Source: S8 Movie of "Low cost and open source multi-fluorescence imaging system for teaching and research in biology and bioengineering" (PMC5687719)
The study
The authors build a low-cost imaging box (470 nm LEDs, blue acrylic excitation filter, amber acrylic emission filter, Raspberry Pi colour camera), with fluorescent protein constructs and Python software, and test it on bacteria growing on plates.

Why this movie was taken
It is the mixed-strain test. E. coli Top10 strains, each carrying one fluorescent protein under a constitutive promoter, were mixed as liquid cultures, diluted and plated together on LB agar. The proteins are sfGFP (emission 510 nm), CyOFP1 (589 nm) and mBeRFP (611 nm); the caption prints mBeRFP twice, and the text indicates that one should be CyOFP1. All are excited at 470 nm and seen through the same filter, so colours are those of the colour camera, not separate channels. Single panel, seen at plate scale. The printed clock runs from 9.0 to 78.7 h over 210 frames, about 20 min apart if evenly spaced. Scale bar 1 cm. Growth temperature is not stated for this movie.

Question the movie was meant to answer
How do colonies on a mixed plate change in size, brightness and colour over time, and can each be assigned to a strain from its colour?

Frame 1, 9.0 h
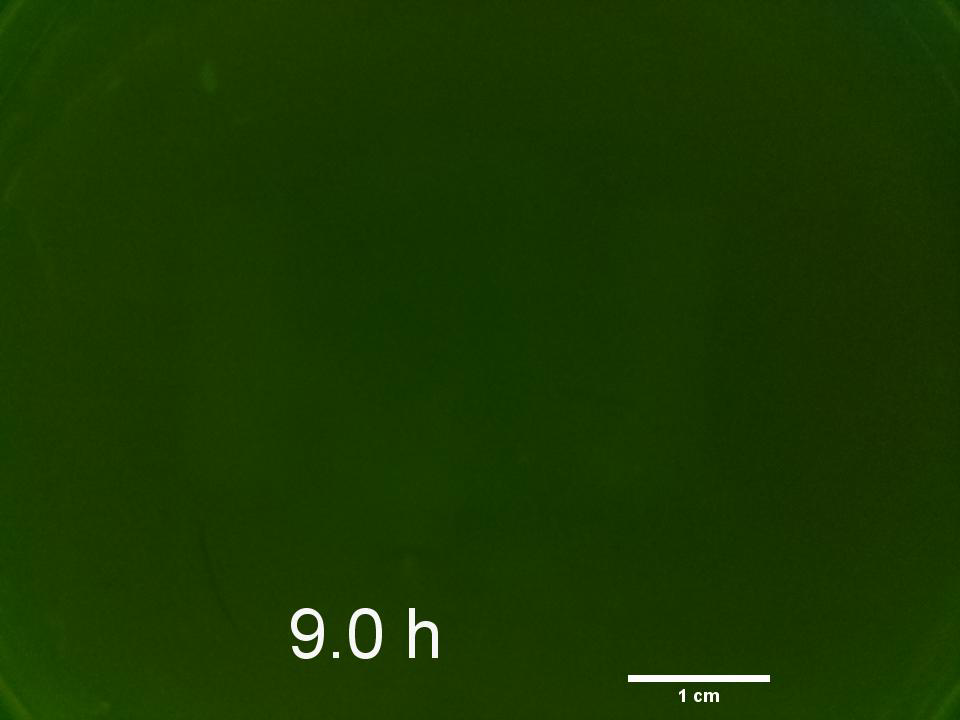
Single E. coli Top10 cells from a mixed liquid culture have been spread on LB agar, and each viable cell should found a colony. Because its descendants stay beside it, each colony should be a clone making one protein: sfGFP, CyOFP1 or mBeRFP. The cells feed on nutrients diffusing through the agar and take oxygen from the air. In other E. coli colonies on hard agar, outward spread is driven by a narrow rim of flat-lying cells, while the interior turns upright, thickens and eventually starves (PMC6411370, PMC12106844). A constitutive promoter needs no inducer, but expression still varies with cell physiology, and each chromophore must mature using oxygen. Brightness therefore reports accumulated mature protein and cell mass together, whereas hue should report strain identity. The experiment asks whether that identity can be read as neighbouring clones grow and compete for nutrients.

At 9.0 h no colony can be distinguished, even in the close-up; the plate shows only a diffuse, uneven glow, probably LB autofluorescence plus leaked excitation light. The founders are probably already dividing as microcolonies too small, or with too little mature protein, to rise above this background. The frame cannot separate that from a prolonged lag, and no strain can yet be assigned.

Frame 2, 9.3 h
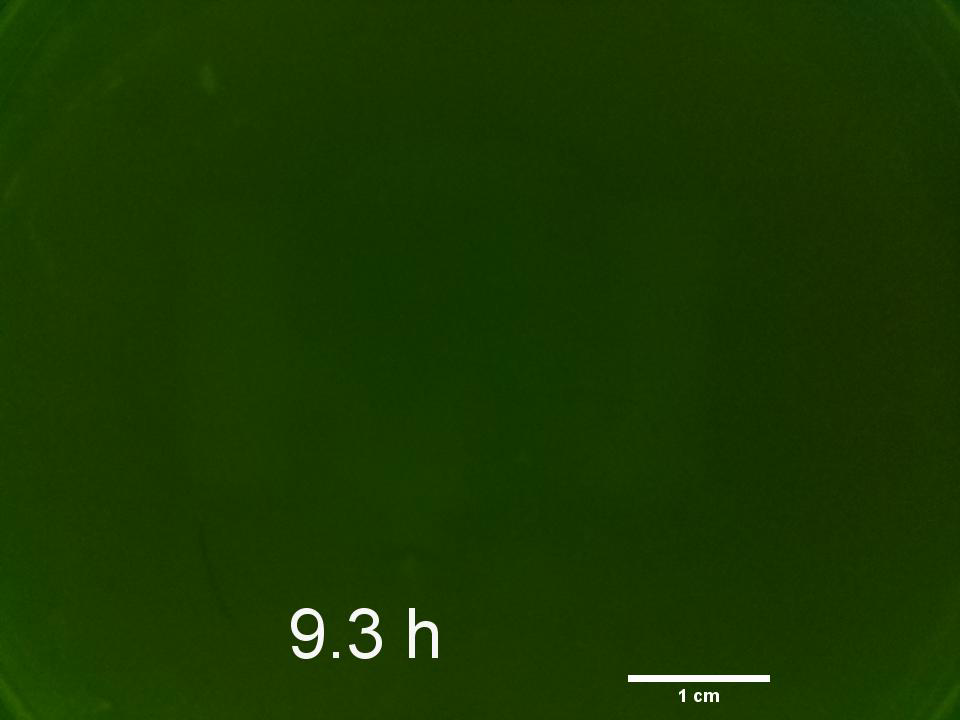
The bacterial population has not visibly changed by 9.3 h: no colony of any strain stands out from the diffuse glow of the plate, and the faint shifts in that glow are no larger than camera noise. That is informative only as a limit. Twenty minutes is about one doubling for E. coli growing fast in LB at 37 °C, and longer at cooler temperatures, so each microcolony could at most have roughly doubled its cells. If a clone is still far below the detection threshold, one doubling of its fluorescent protein would remain hidden, and newly made protein that has not yet matured adds no light. Silent growth and a prolonged lag therefore remain equally compatible with this interval, and no strain can be assigned.

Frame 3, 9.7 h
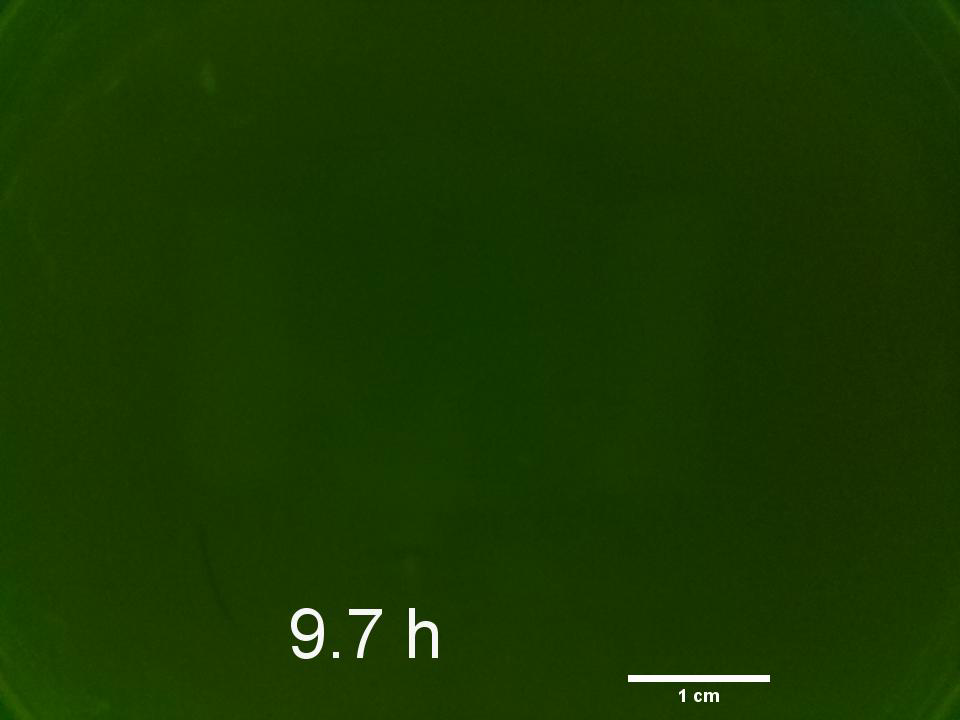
The bacteria still show no detectable colony at 9.7 h. Neither the plate nor the close-up contains a new discrete spot, and the slight changes in the diffuse glow are no larger than the flicker seen between earlier frames.

The scale bar helps put a size on what could be hidden. One image pixel spans roughly 70 µm, so a flat microcolony of about a thousand cells, some ten doublings from its founder, would still fit within a pixel, and its fluorescence would be diluted by the glow of the agar around it. Clones could therefore be well into exponential growth without showing. However, E. coli kept at 37 °C often forms colonies near visibility by about this age. If the clock starts at plating, the blank plate hints at cooler, slower growth, a long lag or weak early fluorescence, but cannot choose among them.

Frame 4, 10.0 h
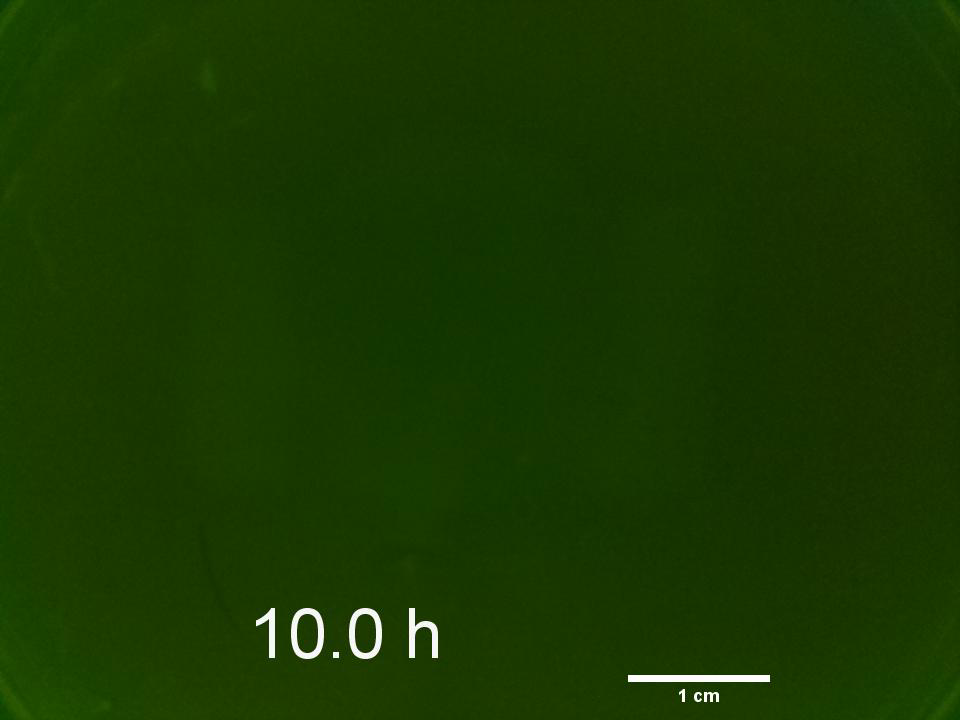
The bacteria still form no recognisable colony at 10.0 h, so any growth remains below detection. One barely perceptible speck near the middle of the plate is probably not a clone. It has been there since 9.0 h with no measurable gain in brightness, and a separate plate of mBeRFP cells filmed in the same box has a similar faint spot at nearly the same place in the camera's view. It is therefore more likely a fixed feature of the imaging box, and its faint tint says nothing about strain.

Sustained brightening and widening is what would mark a colony, because its cells would be adding both biomass and mature protein. Across the hour watched so far, a clone growing at the fast 37 °C rate could have increased about eightfold, yet no population of spots has appeared. Most clones are therefore probably still well below threshold, growing slowly, or both.

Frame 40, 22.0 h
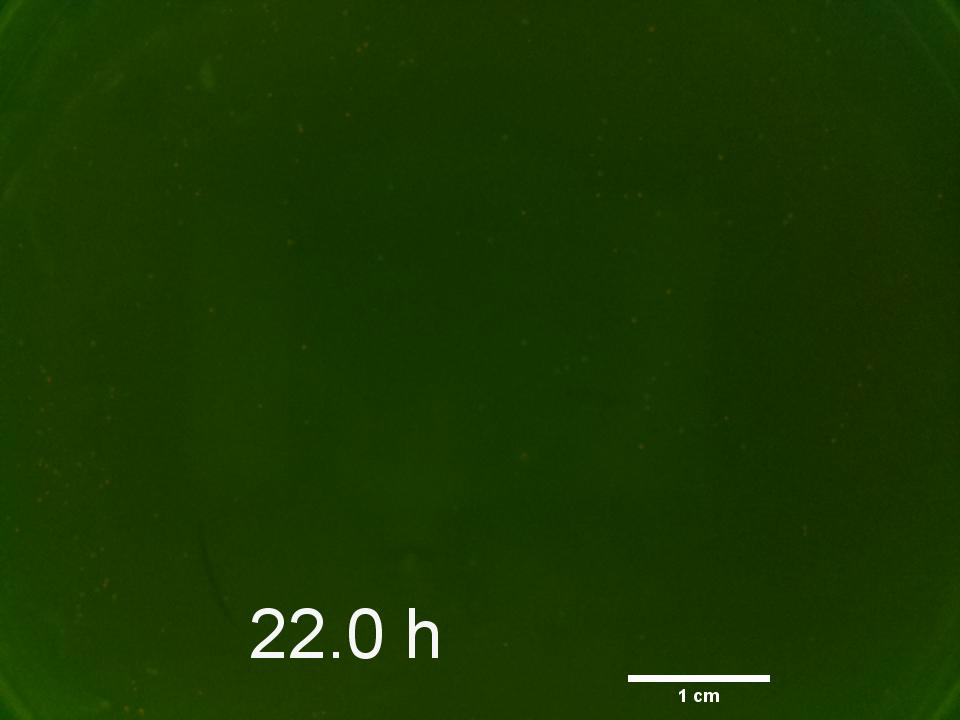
The founders have now grown into clonal microcolonies. By 22.0 h dozens of faint specks are scattered across the agar, holding their positions over the last hour, as sessile clones would. The first became detectable at about 17 to 18 h, so the long blank period was at least partly growth below detection, though a lag may have contributed.

The specks look about 0.45 mm wide, but they have brightened over the last hour without clearly widening, so blur largely sets that width and the colonies are smaller. Even a colony 0.3 mm across might hold only roughly a million cells, or 20 doublings, implying an average of an hour or more per doubling if the clock starts at plating. That is slow for LB at 37 °C and suggests cooler incubation or a long lag.

Some clones already emit toward longer wavelengths, fitting CyOFP1 or mBeRFP, while others look neutral or shorter, perhaps sfGFP. Their light is too weak against the agar to assign strains. The central speck seen at 10.0 h was not the first clone: a new longer-wavelength clone is emerging about 0.3 to 0.4 mm from it.

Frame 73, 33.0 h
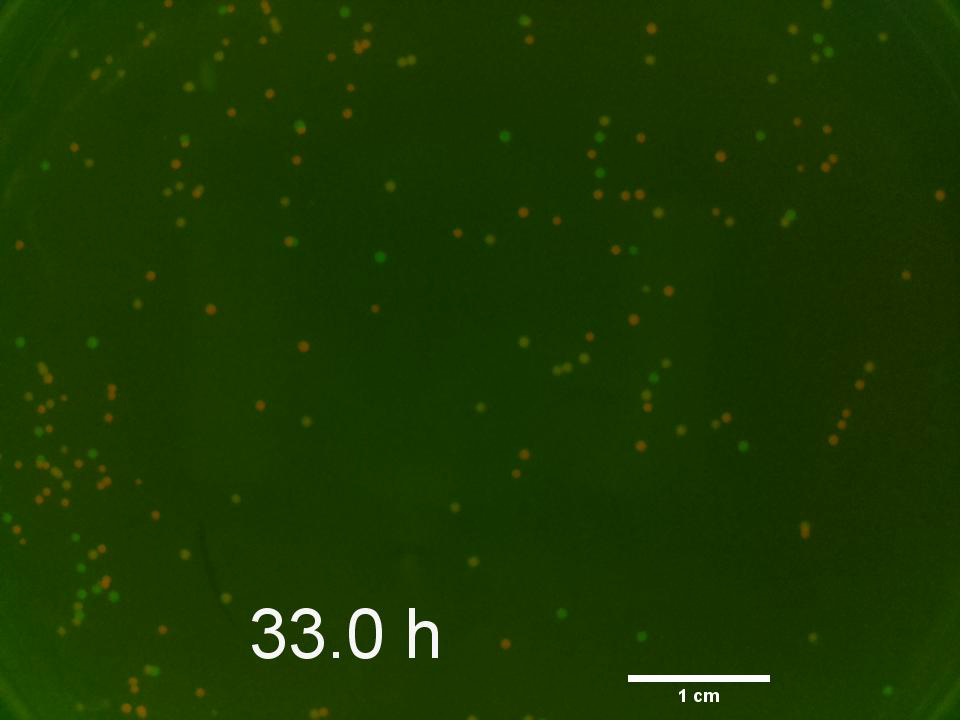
The clones have grown from specks into colonies roughly 0.7 to 0.8 mm across, their edges advancing about 13 µm per hour over the last few hours, now that they are wide enough to resolve. Many 22.0 h specks match these colonies in place, so they were true founders. Mature protein has accumulated as the cell layer thickened, lifting the colonies above the agar glow and separating three hue classes.

The shortest-wavelength colonies are most likely sfGFP. The dimmer yellowish class fits CyOFP1 and the orange-red class mBeRFP: plates of each strain alone, filmed in the same system a few hours younger, show the same two hues, with nearly the same balance of shorter- and longer-wavelength light. Assignment still rests on hue, not on testing each clone.

Touching colonies of different hue remain distinct, as expected if sessile clones do not intermix. Several colonies in the crowded cluster near the dish edge are slightly smaller than isolated ones, possibly from shared nutrients, though later founding or strain differences could do the same.

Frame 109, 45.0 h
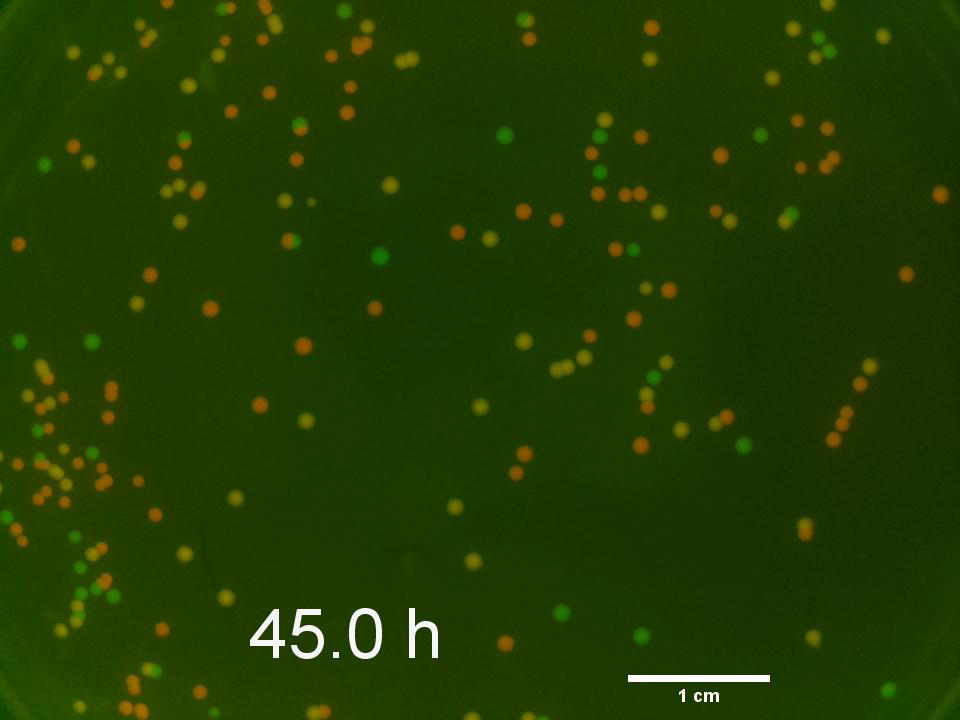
The clones are still expanding and adding mature protein, and no slowdown is evident in the open. Isolated colonies have reached about 1.2 mm across, their edges advancing roughly 16 µm per hour since 33.0 h with little change in pace. Steady radial advance is typical of E. coli colonies on agar before nutrients run out, and in other work it is set by a mechanically limited rim of flat-lying cells rather than by food supply at the edge (PMC12106844); that rim cannot be resolved here.

The CyOFP1 class brightened most and now rivals the mBeRFP class. Its hue did not drift toward red as it rose above the agar glow, as expected of one protein accumulating.

Colonies of all three hues in the crowded cluster remain smaller, many about 1.0 mm, which makes shared nutrients more likely than strain differences. One tiny CyOFP1 colony, at most a trace at 33.0 h, is now clear in a more open area less than 2 mm from an older clone of the same hue, probably from a late-starting or slow-growing founder. Neighbours that have met, such as an sfGFP and mBeRFP pair, keep separate territories, as expected for sessile clones.

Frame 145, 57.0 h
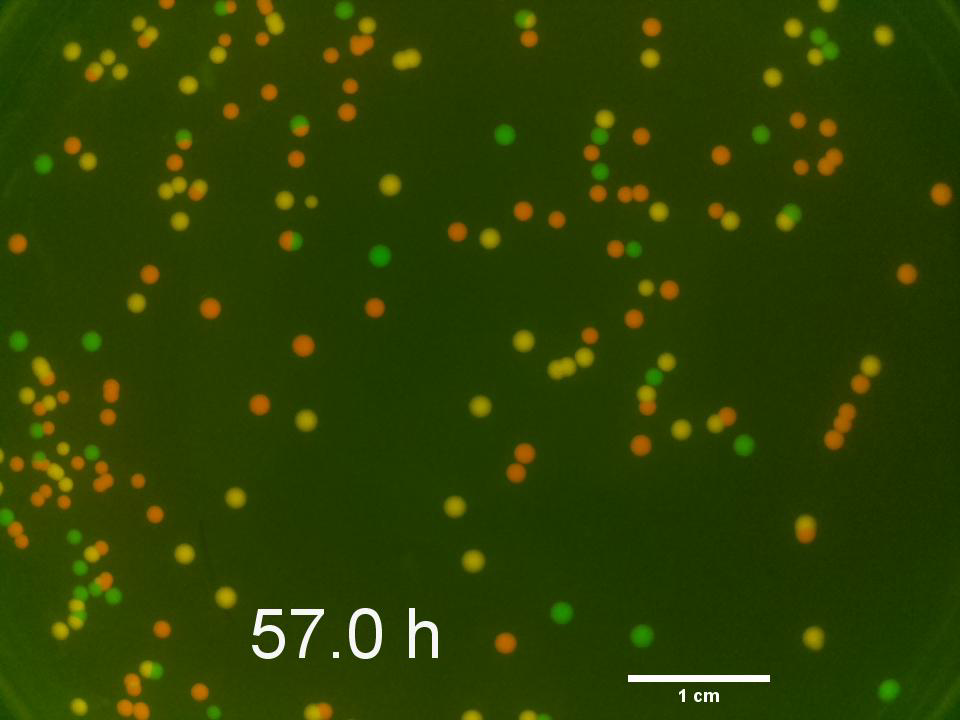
Growth now depends clearly on local crowding. Isolated clones have reached about 1.5 mm, their edges advancing roughly 13 µm per hour since 45.0 h, somewhat slower than before. Colonies of all three hues in the edge cluster gained only about 0.1 to 0.15 mm, reaching roughly 1.1 to 1.3 mm, a third to a half of the isolated rate. That shared slowdown across strains strengthens the case that neighbours deplete common nutrients, although accumulated waste could contribute.

The small late colony grew from roughly 0.8 to 1.0 mm, less than the 0.3 mm gained by isolated clones. It appeared late, and it is not catching up, perhaps because its older neighbour shares its agar.

CyOFP1 clones brightened most, by about half on the camera's scale, and mBeRFP and sfGFP by roughly a quarter to a third. Crowded clones brightened while widening little, so mature protein probably still accumulates as layers thicken or growth slows. The agar's warmer glow is probably scattered colony light: it also develops around colonies on plates of CyOFP1 or mBeRFP alone, but not on a plate of sfGFP alone. Hue classes and borders between touching clones persist.

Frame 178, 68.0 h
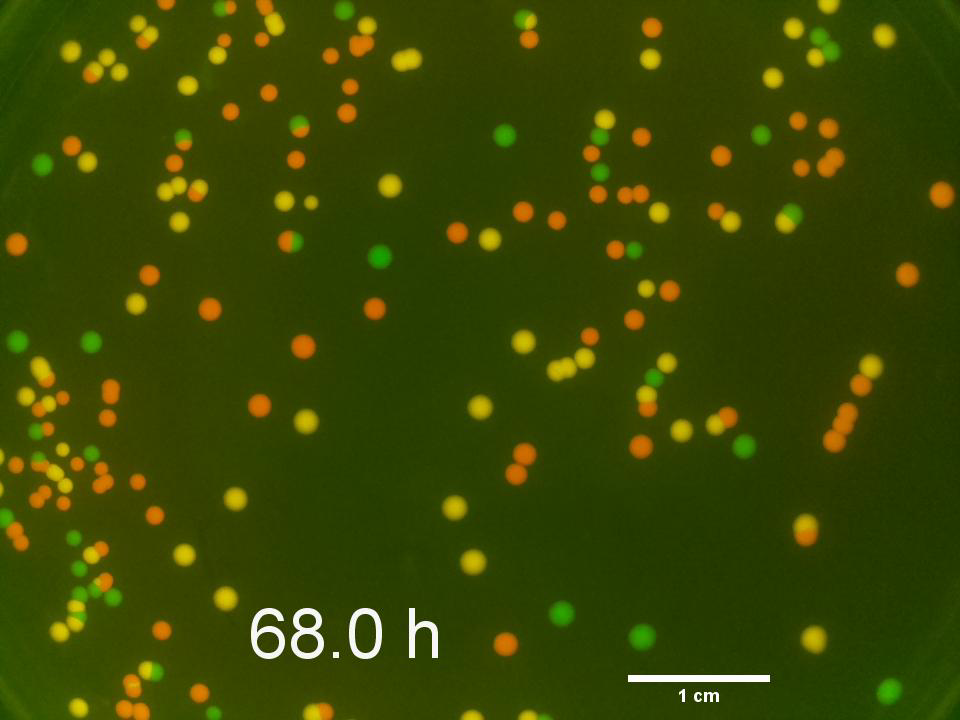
Radial growth is slowing even in uncrowded clones, while fluorescent protein still accumulates. Isolated colonies reach only about 1.6 to 1.7 mm, so their edges advanced roughly 5 to 9 µm per hour since 57.0 h, confirming the slowdown. Crowded clones of all three strains barely widened. Nutrient depletion probably now reaches the open areas too, perhaps with waste. Companion plates of one strain, with far fewer colonies, still spread at about 9 to 12 µm per hour at this age, so drying or plate age alone is a weaker explanation. The late colony added about 0.1 mm, reaching roughly 1.1 mm, and remains well behind its older neighbour.

CyOFP1 clones again brightened most, by about a quarter on the camera's scale; mBeRFP and sfGFP each gained about a sixth. With less division to dilute them, stable proteins probably build up from continued synthesis and maturation, though colony thickening would look similar.

The agar's warmer glow is strongest around crowded colonies, as expected for scattered or stray colony light. sfGFP clones there look slightly yellower, probably contaminated by that light, yet the three classes and the borders between touching clones remain readable.

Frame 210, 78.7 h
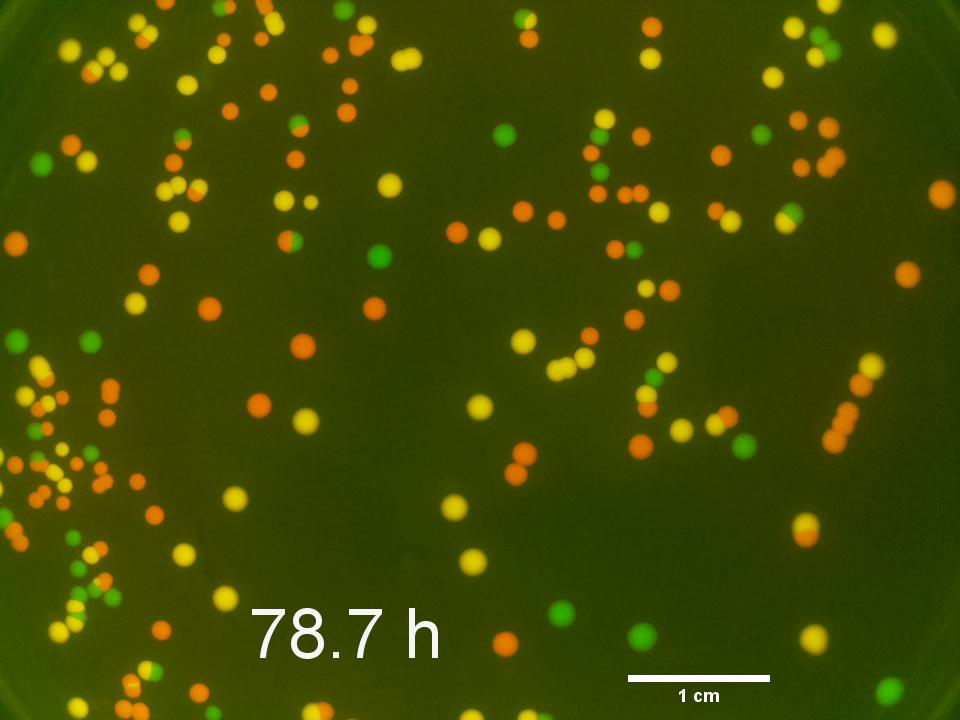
The clones have nearly stopped spreading, as expected for a population approaching stationary phase. Isolated colonies gained about 0.1 mm since 68.0 h, ending near 1.7 to 1.8 mm, so their edges advanced only about 5 µm per hour. Crowded clones show hardly any resolvable widening, and the late colony, near 1.2 mm, remains much smaller than its older neighbour. Nutrient depletion is still the likeliest brake, although waste or drying agar could add to it.

All three strains still brightened slightly, by under a tenth for mBeRFP and sfGFP and up to about an eighth for CyOFP1; the camera's compressed response to bright colonies makes that ranking weak. Continued synthesis, maturation or colony thickening could explain these gains. The warmer agar glow now reaches open areas but fades with distance from CyOFP1 and mBeRFP colonies and is weakest in the sparse region near isolated sfGFP clones, which fits stray colony light.

Three well-separated hue groups and sharp borders between unlike clones persist, so strain can be read by hue: about 86 mBeRFP, 65 CyOFP1 and 22 sfGFP colonies, the last clearly the minority. Hue cannot separate touching clones of one strain; only colony outlines can.

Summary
Each viable E. coli founder grew into a sessile clone whose constitutive promoter kept supplying one fluorescent protein. No colony was identifiable from 9.0 to 10.0 h, so lag and hidden growth could not be separated; the first became detectable at about 17 h and half by about 21 h. In the kymograph, two neighbouring mBeRFP clones emerged at roughly 19 to 23 h and met, and a third beside them joined the chain. By 33.0 h most colonies were 0.7 to 0.8 mm across and three hue classes were visible.

Isolated clones reached about 1.2 mm at 45.0 h and 1.5 mm at 57.0 h, ending near 1.7 to 1.8 mm at 78.7 h. Their edges slowed from about 16 µm per hour to about 5. Crowded clones fell to less than half the isolated rate by 57.0 h and nearly stopped by the end, probably because neighbours drained the same nutrients. Protein signal rose after spread had slowed in all three strains, most in CyOFP1, so brightness and spread became partly uncoupled. Touching clones of different strains kept separate territories.

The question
The movie answers the size, brightness and hue parts clearly at plate scale. Colonies are undetectable at 9.0 to 10.0 h, faint at 22.0 h, separable into three hues at 33.0 h and easiest to classify from 57.0 to 78.7 h. Growth slows while brightness continues to rise, by amounts that differ modestly between hue classes.

Strains can be assigned from colour. About 170 resolved colonies fall into three separated groups: roughly 86 mBeRFP, 65 CyOFP1 and 22 sfGFP. Plates of each strain alone, filmed in the same system, show matching hues, so the yellowish class is CyOFP1 and the orange-red class mBeRFP, though no clone here was tested directly. Light from neighbours makes sfGFP clones slightly yellower in crowded areas, but not enough to confuse the classes.

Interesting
Crowded clones of all strains kept brightening between 57.0 and 78.7 h while widening by only about 0.1 mm. Stable protein may accumulate without dilution, since stationary-phase E. coli can still transcribe and translate (PMC7298701), mature late, or simply fill a thicker colony. In other work colony height saturates before spread stops (PMC12106844), which argues mildly against thickening. I am confident of the brightening but not its cause. Colony height profiles, plus blocking translation at 57 h, would separate these.

Founders less than about a millimetre apart formed split colonies with nearly straight borders, such as several sfGFP–mBeRFP pairs. Equal expansion from both sides would give this geometry, suggesting similar fitness. I am fairly sure of the borders, less of the fitness. Pairing founders at set distances, with strains exchanged, would test it.

One CyOFP1 clone first showed near 31 h, about ten hours after most, never caught up, and ended near 1.2 mm beside an older neighbour. A long-lag or injured founder that met depleting agar would fit; osmotic injury delays E. coli colonies by hours (PMC7876490). Its hue argues against a contaminant, and stragglers also appear on single-strain plates, so mixing strains is not required. A slow mutant remains possible. Restreaking it and timing single-cell lag would help decide.

